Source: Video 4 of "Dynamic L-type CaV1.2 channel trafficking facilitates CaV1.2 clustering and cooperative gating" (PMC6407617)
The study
The authors express fluorescently tagged L-type CaV1.2 channels, with accessory subunits, in tsA-201 cells (a human embryonic kidney-derived line). They use live imaging to ask how the channels move inside the cell and near its surface, and whether the cytoskeleton matters.

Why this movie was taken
It is a control for the red channel label. Two untransfected cells lie next to a cell transfected with CaV1.2-RFP; all are vehicle-treated, with no cytoskeletal drug. Left panel: 561 nm channel, CaV1.2-RFP (red). Centre: 488 nm channel, FM 1-43 (green), a plasma membrane dye washed in during the recording. Right: merge. Green arrows (left) and red arrows (centre) mark the untransfected cells. Spinning-disk confocal z-stacks over time; for FM 1-43 recordings the methods describe maximum-intensity projections. The printed clock runs from 0.0 to 247.5 s. Scale bar 10 µm.

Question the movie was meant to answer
How does the red signal in untransfected cells compare with that in the transfected cell, before and after the membrane dye is added?

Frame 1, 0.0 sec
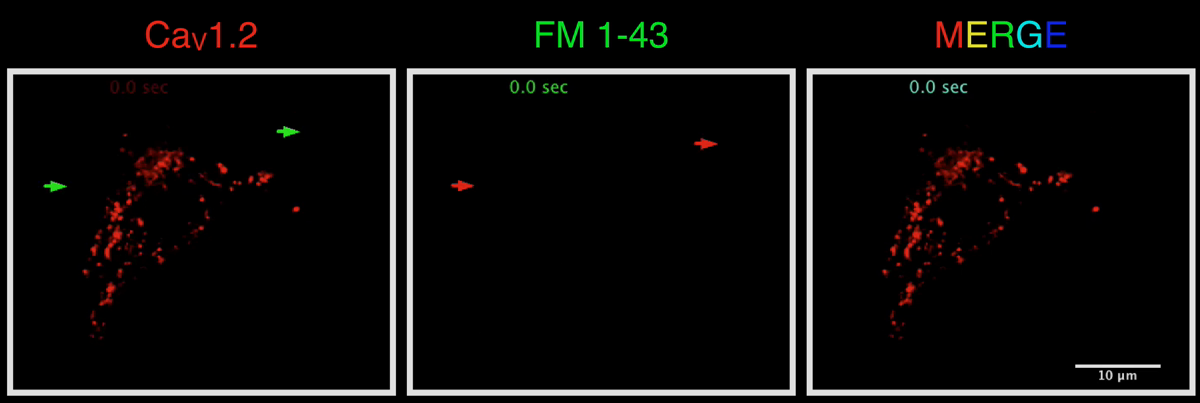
The transfected tsA-201 cell carries its CaV1.2-RFP mostly in discrete puncta, probably vesicles and other membrane compartments of the trafficking route. CaV1.2 is the pore-forming subunit of an L-type calcium channel. From other work, it is made in the ER, its accessory subunits help it reach the surface, and endocytosis takes it back in for recycling or degradation.

Here, puncta crowd into a patch beside a dark oval that is probably the nucleus, a position that would suit Golgi or recycling compartments, though no organelle marker confirms this. Others line that oval and extend out into the cell's tapering ends. No continuous surface outline is seen, so surface channels are sparse, clustered or too dim to detect. A single frame cannot show which puncta move.

The two arrowed untransfected neighbours give no detectable signal in the CaV1.2 channel, so autofluorescence at this display setting is negligible and the puncta depend on the expressed construct. FM 1-43 is also absent, as expected before wash-in. This dye fluoresces strongly once inserted in the outer membrane leaflet, so it should reveal the neighbours, and its broad emission makes them a test of whether dye leaks into the CaV1.2 channel.

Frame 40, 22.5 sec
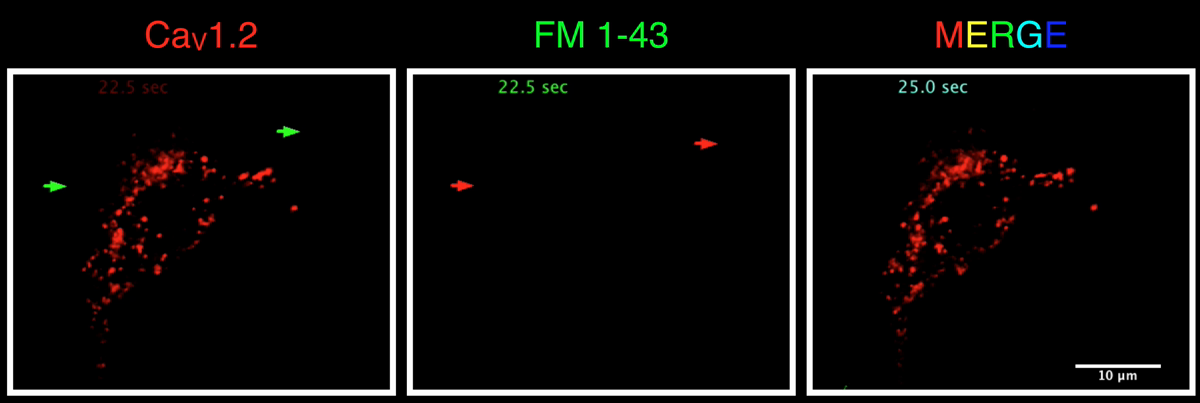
The transfected cell is reshuffling its CaV1.2-carrying compartments within seconds, while their overall layout holds. In the arm pointing away from the nucleus, puncta gather into a compact cluster by about 7.5 s and have spread into a short string by 22.5 s. At the opposite tapering end, faint puncta show up 3–4.5 µm beyond the earlier limit from 5 s, flickering in and out. Puncta beside the presumed nucleus also change position, yet the crowded patch and the dark oval persist, and one isolated peripheral spot barely shifts.

Such local rearrangement fits vesicles carried by motors along microtubules, mixed with pausing and tethering. That is an inference, since no cytoskeleton is labelled or disrupted here, and spots this crowded cannot be followed individually at this sampling. The whole cell's CaV1.2 signal also rises by about 60% by 7.5 s and slips halfway back by 22.5 s. So some of the newly visible tip puncta may simply have crossed the detection limit, through a focus or brightness change, rather than moved outward.

The untransfected neighbours remain dark in the CaV1.2 channel. FM 1-43 has not labelled any cell yet, so this is still the pre-dye baseline.

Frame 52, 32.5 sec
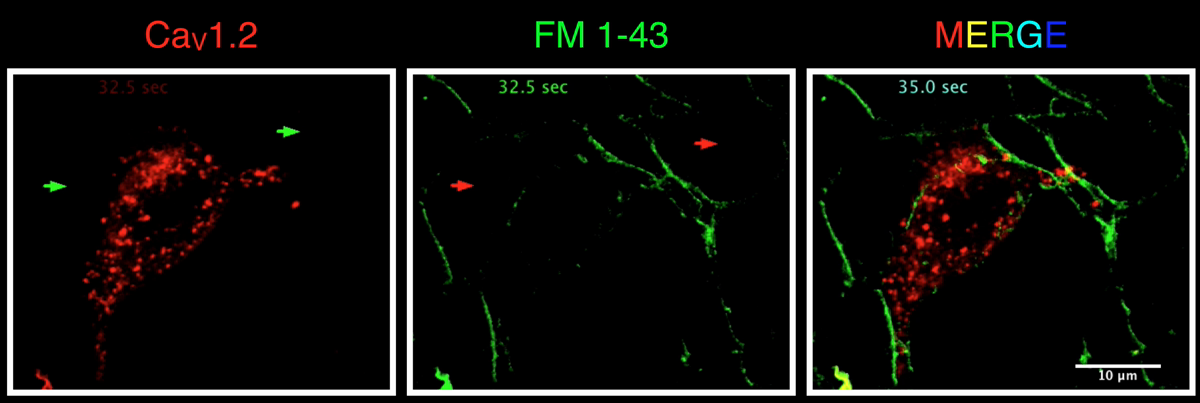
FM 1-43 has reached the cells and is inserting into their outer membrane leaflets: the first traces appear at about 27.5 s, and borders around the arrowed neighbours are clear by 32.5 s. Their interiors stay dark, so the dye has reached surface membrane without detectable uptake. The strongest staining lies where cells meet, probably because membranes are apposed or folded there. The transfected cell's own margin is only patchily stained.

The neighbours' stained borders give no visible CaV1.2 signal. One intensely stained object at the field edge, perhaps a cell fragment, does appear in that channel only after dye arrives, suggesting leakage at very high dye load.

As the dye arrives, fainter CaV1.2 signal fills in between the puncta across the transfected cell, including the presumed nucleus's far side: it covers about half of the cell by 32.5 s, against under a third at 22.5 s. Dye leakage is an unlikely source, because the cell interior shows no FM 1-43 and the neighbours gain nothing. Dimmer channel-containing compartments brought into view by a wash-induced focus or shape shift, or real redistribution, could explain it. Some puncta in the arm overlap stained membrane, but a projection cannot show insertion.

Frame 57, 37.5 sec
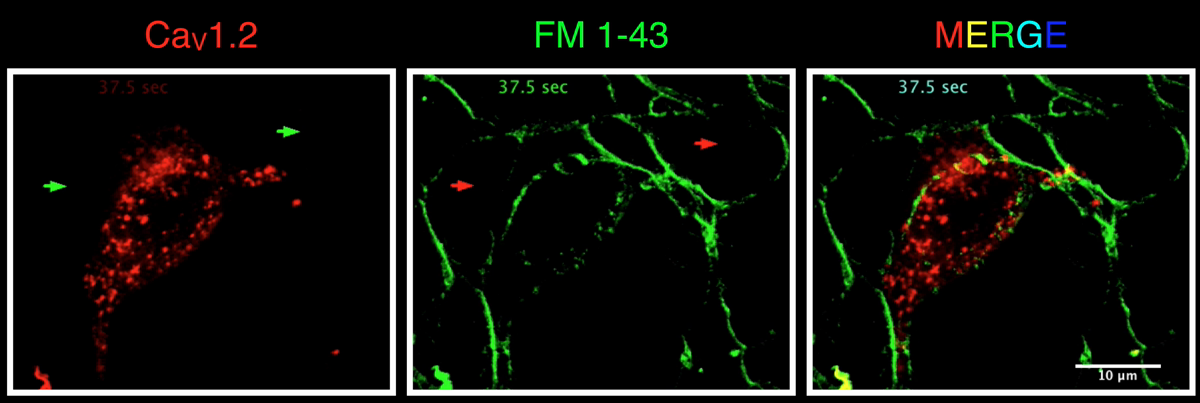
FM 1-43 is accumulating in surface membrane, as lipophilic dye delivered by the wash partitions into more of each cell's outer leaflet. Contacts already stained brighten in two steps, at 35.0 and 37.5 s, and keep their layout, so the rise reflects dye loading rather than membrane growth. The transfected cell, only patchily outlined before, now shows an arc along the side facing one arrowed neighbour and a dotted line along the opposite side. Cell interiors remain largely dark, so endocytic uptake is still undetectable.

The neighbours' brighter borders still give no visible CaV1.2 signal, strengthening the control. A faint spot away from the transfected cell does appear in that channel from 35.0 s and coincides with a bright FM 1-43 spot, again suggesting leakage where dye is very concentrated.

The transfected cell's faint CaV1.2 signal keeps spreading between the puncta and now covers about 60% of the cell, while the brightest puncta and the crowded patch keep their places. Because only the transfected cell gains it, the rise depends on the expressed construct, though a slight focus or shape change remains possible. The patch spans the arc, with faint puncta beyond it, so the arc may partly be overlapping membrane.

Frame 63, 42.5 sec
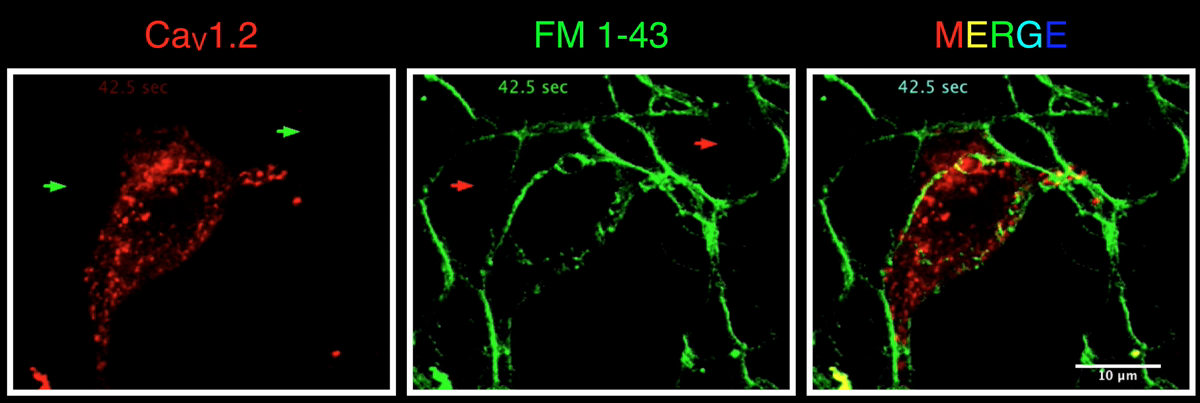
FM 1-43 keeps partitioning into outer membrane leaflets, now including the transfected cell's sparsely stained side. By 40.0 s its margin along the far side of the presumed nucleus shows short curved and looped profiles, probably surface folds or small protrusions, which thicken by 42.5 s. Endocytic pits cannot be excluded, but their coincidence with brightening of established contacts favours dye loading. A thin border running from the contact network toward the left-hand arrowed neighbour also becomes traceable. Cell interiors still show no clear uptake.

Both neighbours stay dark in the CaV1.2 channel although their membranes carry more dye, so ordinary surface staining still does not mimic the channel signal.

In the transfected cell, the fine CaV1.2 haze reaches about two thirds of the cell and makes its outline traceable, while the brightest puncta lose a little intensity and stand out less. The arm's cluster loosens into a string. The cell's total signal does not fall and the isolated peripheral spot stays bright, so this is not bleaching or channel loss; a slight focus or shape change, or spread of channels into dimmer compartments, is likelier.

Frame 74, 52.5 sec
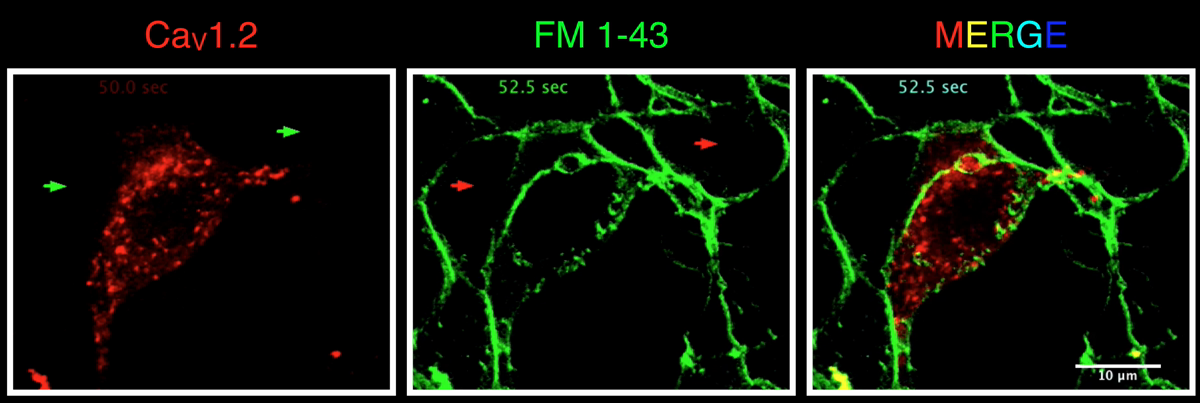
FM 1-43 is still loading outer leaflets, but more slowly: total staining gains roughly 40% over these 10 s, against more than 50% in the preceding 5 s, and the contacts keep their layout. The transfected cell's sparse margin beside the presumed nucleus gains thicker hooked profiles, and short segments fill in along its lower edge, as expected if dye is reaching folded or less accessible surface. No cell shows clear internal dye accumulation.

Along the arc, the loop already present at 42.5 s becomes a nearly complete ring about 2 µm across, framing a bright part of the CaV1.2 patch. Its continuity with the arc suggests a surface fold or a small protrusion seen in projection, rather than a freshly internalised compartment; the channels may lie above or below it.

CaV1.2 puncta beside the nucleus and in the arm keep making small shifts, while the patch and the isolated peripheral spot hold position within a fraction of a micrometre. The haze between them continues to build, so the transfected cell's total CaV1.2 signal is now about twice its pre-dye level at 22.5 s, which argues against channel loss. Both neighbours remain dark in the CaV1.2 channel despite well-stained borders.

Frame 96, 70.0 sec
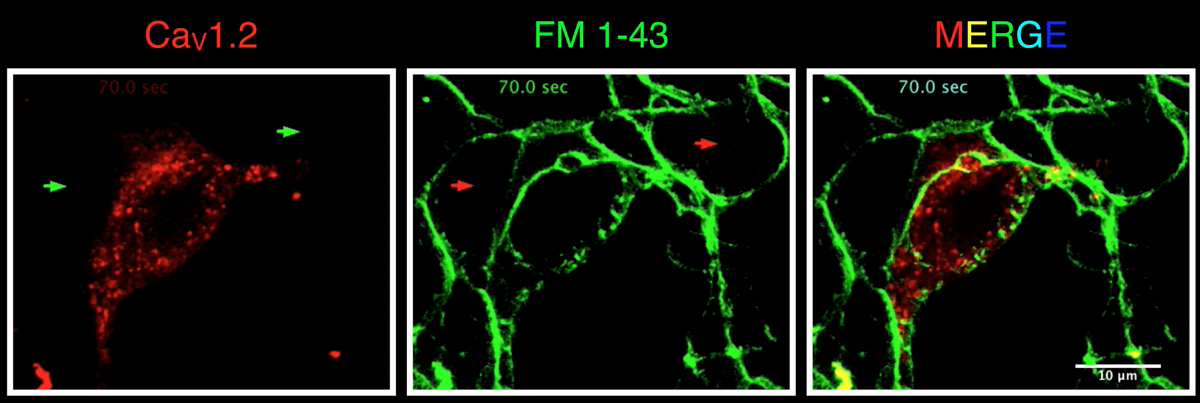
FM 1-43 labelling is approaching a plateau. Over these 17.5 s total staining gains only about 15%, as expected if dye in the outer leaflets is nearing balance with the bath. Fine dotted borders still fill in, including one beyond the arc that encloses the outer part of the CaV1.2 signal. This supports the arc being an overlapping edge or fold crossing the transfected cell, not its outer limit.

The ring on the arc stays attached and hardly changes its opening, about 2.3 by 1.6 µm, consistent with a stable surface fold. Hooked profiles beside the presumed nucleus become more bead-like but remain at the margin, so endocytosis is not demonstrated.

CaV1.2 puncta keep rearranging around the stable patch. By 70.0 s, several line up below it, perhaps along a cytoskeletal track, and the arm's string looks more broken up. The cell's overall CaV1.2 signal peaks at about 55 s and then holds.

Both neighbours' stained borders remain essentially dark in the CaV1.2 channel. A few faint specks appear beyond the end of the arm, just inside the right-hand neighbour's outline. They lie about 1.3 µm past the stained contact and carry no FM 1-43, so they are more likely channel puncta from the arm's tip than dye leakage.

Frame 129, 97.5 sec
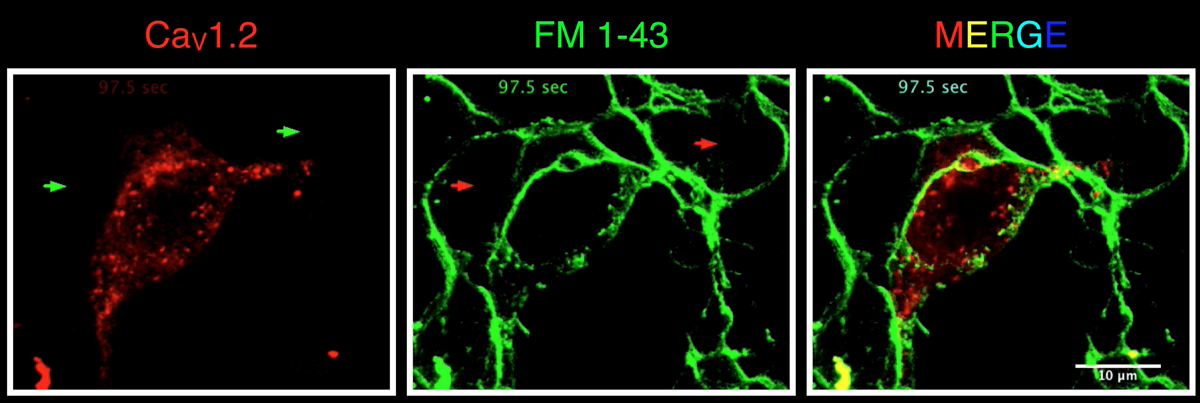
The transfected cell's CaV1.2 signal extends outward past the end of its arm, the clearest directed change so far. The faint specks of 70.0 s grow into a cluster of about 1 µm² by 97.5 s, lying just inside the outline of the right-hand arrowed neighbour and about 1 µm past the stained contact. Almost no FM 1-43 coincides with it, which argues against dye leakage and favours vesicles entering the arm's tip, probably above or below the neighbour. Transfer into the neighbour cannot be excluded in a projection.

FM 1-43 loading has largely levelled off, so the remaining changes mostly report membrane remodelling. A short, thin spike appears beside the transfected cell's lower tapering end by about 80 s and persists to 97.5 s, probably a filopodium or small edge fold. The ring on the arc flattens slightly but stays attached. Beside the presumed nucleus, one FM 1-43 bead lies slightly inside the margin from about 85 s and briefly overlaps a CaV1.2 punctum near 92.5 s; endocytic uptake is possible, but a fold seen in projection would look the same.

The line of puncta below the patch soon breaks up, weakening the track idea. Away from that cluster, both neighbours remain essentially dark in the CaV1.2 channel.

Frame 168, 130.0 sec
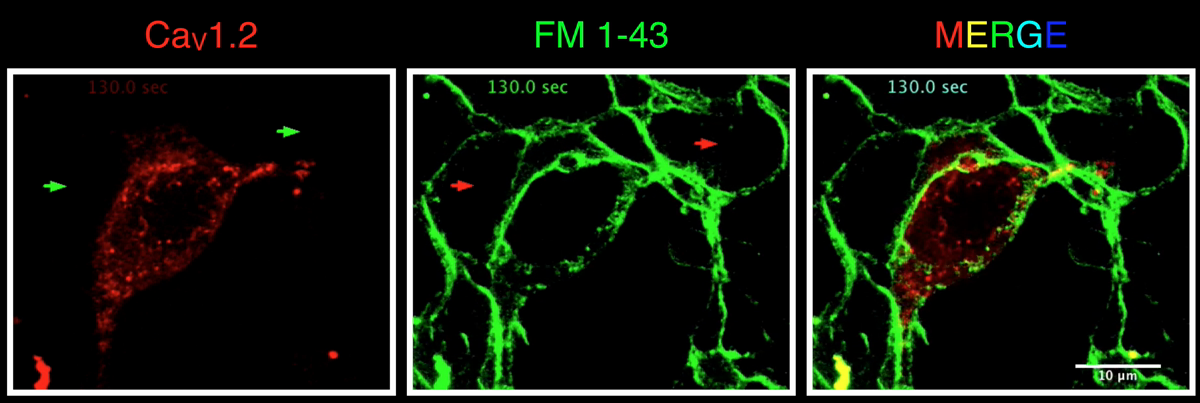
The transfected cell continues to remodel its surface while FM 1-43 labelling stays near plateau, so new membrane shapes are unlikely to be late staining. From about 105 s, the lower end of the arc thickens and curls into a small loop, still attached at 130 s and probably a fold. The ring higher on the arc keeps its size, so its earlier flattening was not a steady collapse. The spike also persists, as a filopodium or edge fold could. Across the contact from the tapering end, over an unarrowed neighbouring cell, a bead of staining lengthens into a short curved profile by about 122.5 s; it could be a fold or internalised membrane of that neighbour.

CaV1.2 puncta in the arm draw into a denser strand overlapping stained membrane, and the cluster beyond it, inside the right-hand neighbour's outline, doubles to about 2.4 µm². Together these fit continuing outward delivery along the arm. A cluster near the tapering tip overlaps the border for about 15 s and then fades. Projection cannot show insertion. By 130 s, puncta outline the presumed nucleus more clearly, perhaps through redistribution or a focus shift.

Elsewhere, both neighbours stay essentially dark in the CaV1.2 channel despite sustained membrane labelling.

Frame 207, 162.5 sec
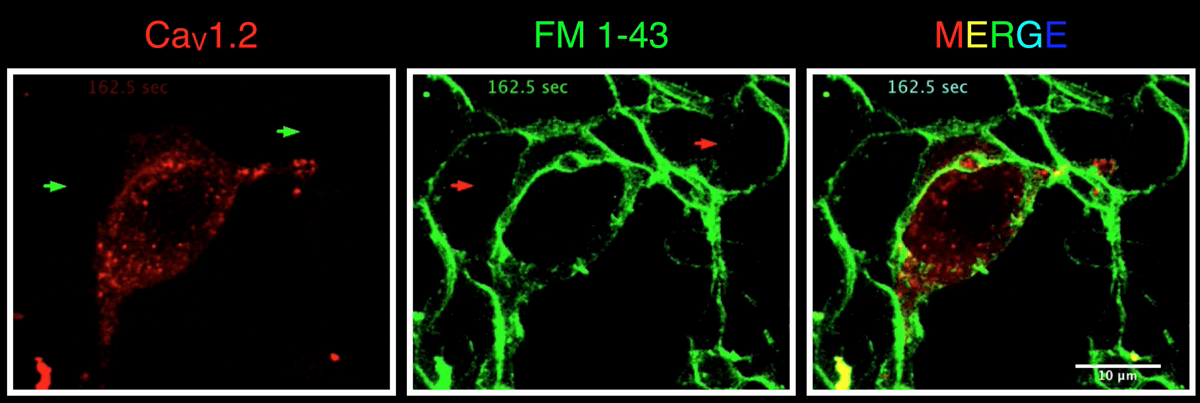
The transfected cell concentrates its surface remodelling at the base of its lower tapering end. The small loop at the foot of the arc narrows by about 147.5 s, then gives way to a lacework spreading across that base by 157.5 s and a thick, compact patch by 162.5 s. FM 1-43 signal there rises by about a quarter while the total stays flat, so this probably reflects membrane ruffling or folding; a shift in focus could contribute. The nearby spike shortens and thickens into a stub, as a retracting filopodium or fold would, while a small projection pushes beyond the lower margin at about 157.5–162.5 s. The curved profile across the contact from the tip thins but is still faintly present, so its identity stays unresolved.

In the arm, the dense CaV1.2 strand breaks up while the cluster beyond it brightens by nearly half and spreads to about 3 µm² inside the right-hand neighbour's outline, suggesting outward redistribution. Puncta near the tapering base mingle with the lacework, but projection cannot show insertion. The nuclear outline of puncta fades again, so its earlier sharpening was transient.

Apart from that overlapping cluster, both neighbours remain essentially dark in the CaV1.2 channel, and FM 1-43 still shows no clear internal accumulation.

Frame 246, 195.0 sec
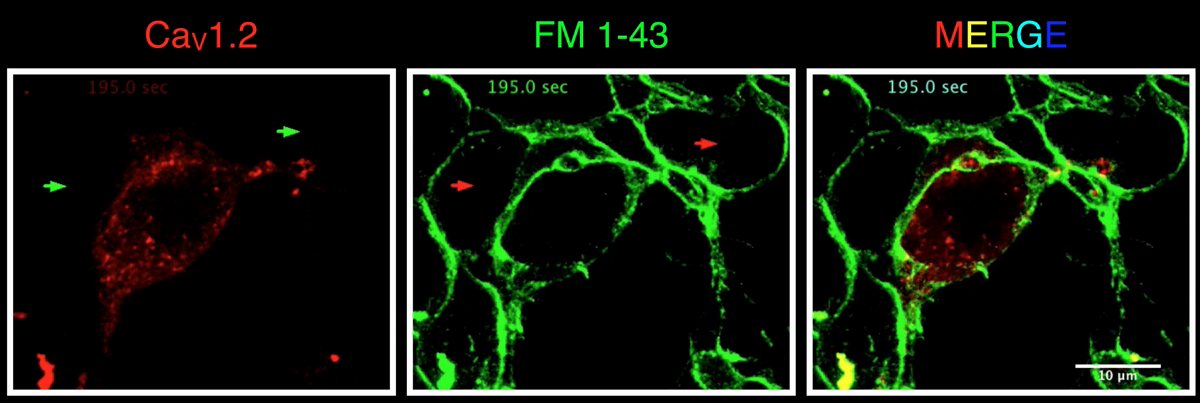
The transfected cell's surface remodelling is now quieter than the reworking seen up to 162.5 s. The lacework at the base of its lower tapering end keeps rearranging without spreading further. The projection on the lower margin narrows into a slim, bent spike by about 187.5–195 s, as a filopodium or small fold could. The separate stub beside the tapering end flattens into a patch, with only a thin thread extending from it at about 175–180 s. Beside the presumed nucleus, thick folded profiles thin towards a beaded margin, as smoothing folds would, although a focus shift could look similar. The ring stays attached to the arc, still framing CaV1.2 signal.

CaV1.2 puncta keep changing position around the tapering base and nucleus, but fewer stand out by 195 s and the signal looks dimmer and more even. Dispersal, a focus change or some bleaching could explain this; channel loss cannot be inferred. In the arm, puncta nearer the cell body fade while the cluster inside the right-hand neighbour's outline persists, forming a ring of puncta by about 180 s, so its outward growth has levelled off.

FM 1-43 still marks mainly surface membrane. Away from the overlapping cluster, both stained neighbours remain essentially dark in the CaV1.2 channel.

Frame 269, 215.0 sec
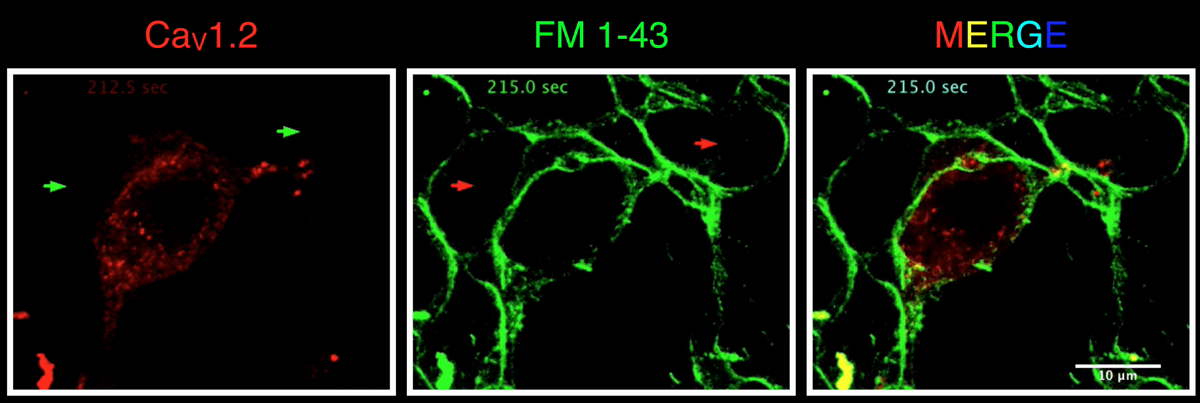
The transfected cell keeps shuffling its CaV1.2 compartments while their overall arrangement holds. Between the presumed nucleus and the tapering base, several puncta form a loose cluster by about 200–207.5 s, then shift and spread by 215 s, as vesicles that move briefly and pause would. Puncta trace the nuclear outline more distinctly again, but mainly because the haze between them is fading: the cell's CaV1.2 signal falls by nearly a fifth over these 20 s.

FM 1-43 staining falls by about the same fraction, at contacts and around both neighbours as well as on the transfected cell. A loss shared by two labels and several cells points to focus drift, or to bleaching with dye loss, rather than to channel degradation or membrane withdrawal.

In the arm, the inner cluster is still present, while the outer group inside the right-hand neighbour's outline dims and separates into distinct spots. The inner cluster overlaps a stained contact, but equally bright neighbour borders give no CaV1.2 signal, favouring real channel over dye leakage there.

The ring keeps its shape and the spike on the lower margin shortens into a blunt stub. Elsewhere the neighbours remain dark in the CaV1.2 channel, and dye uptake is still not evident.

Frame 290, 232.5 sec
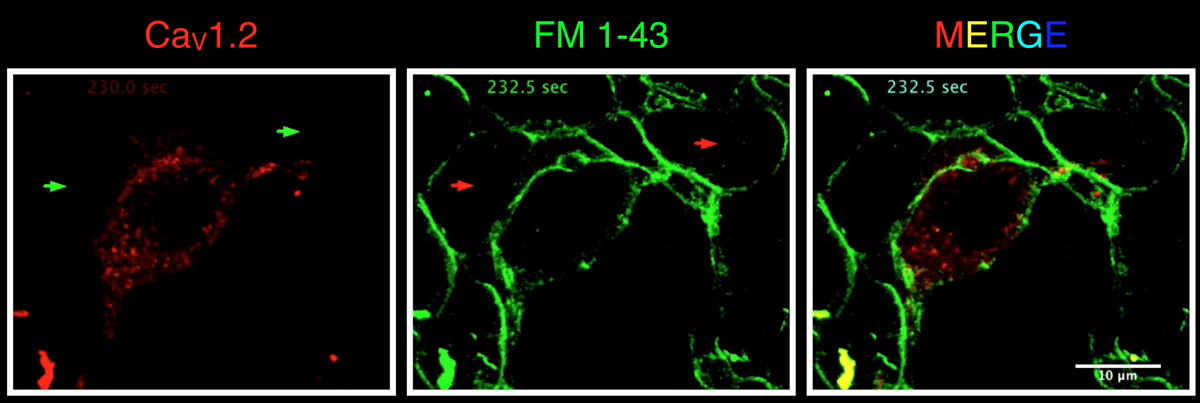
FM 1-43 staining continues to thin across several cells at once, losing about another fifth since 215 s. The left-hand neighbour's border becomes more broken, as do the transfected cell's lower margin and the lower part of its arc. The thick contacts lose signal too, but started so bright that they still look solid. The transfected cell's CaV1.2 signal falls by a similar fraction. A change shared by separate cells and both labels points to focus drift, or bleaching with dye loss, rather than membrane being withdrawn. The stub on the lower margin turns upright by about 225 s and shrinks to a small bead by 232.5 s; retraction is plausible, but the general thinning could exaggerate it. The ring still frames CaV1.2 signal, and no cell shows clear dye uptake.

CaV1.2 compartments keep exchanging places. Puncta stand out against the fading haze at the tapering base from about 222.5 s, and some gather beside the nucleus's far side. In the arm, the inner cluster draws out into a strand while the upper outer spots, over the right-hand neighbour, fade; movement or defocus is possible, but net inward transport is not shown.

Away from those spots, both neighbours remain dark in the CaV1.2 channel.

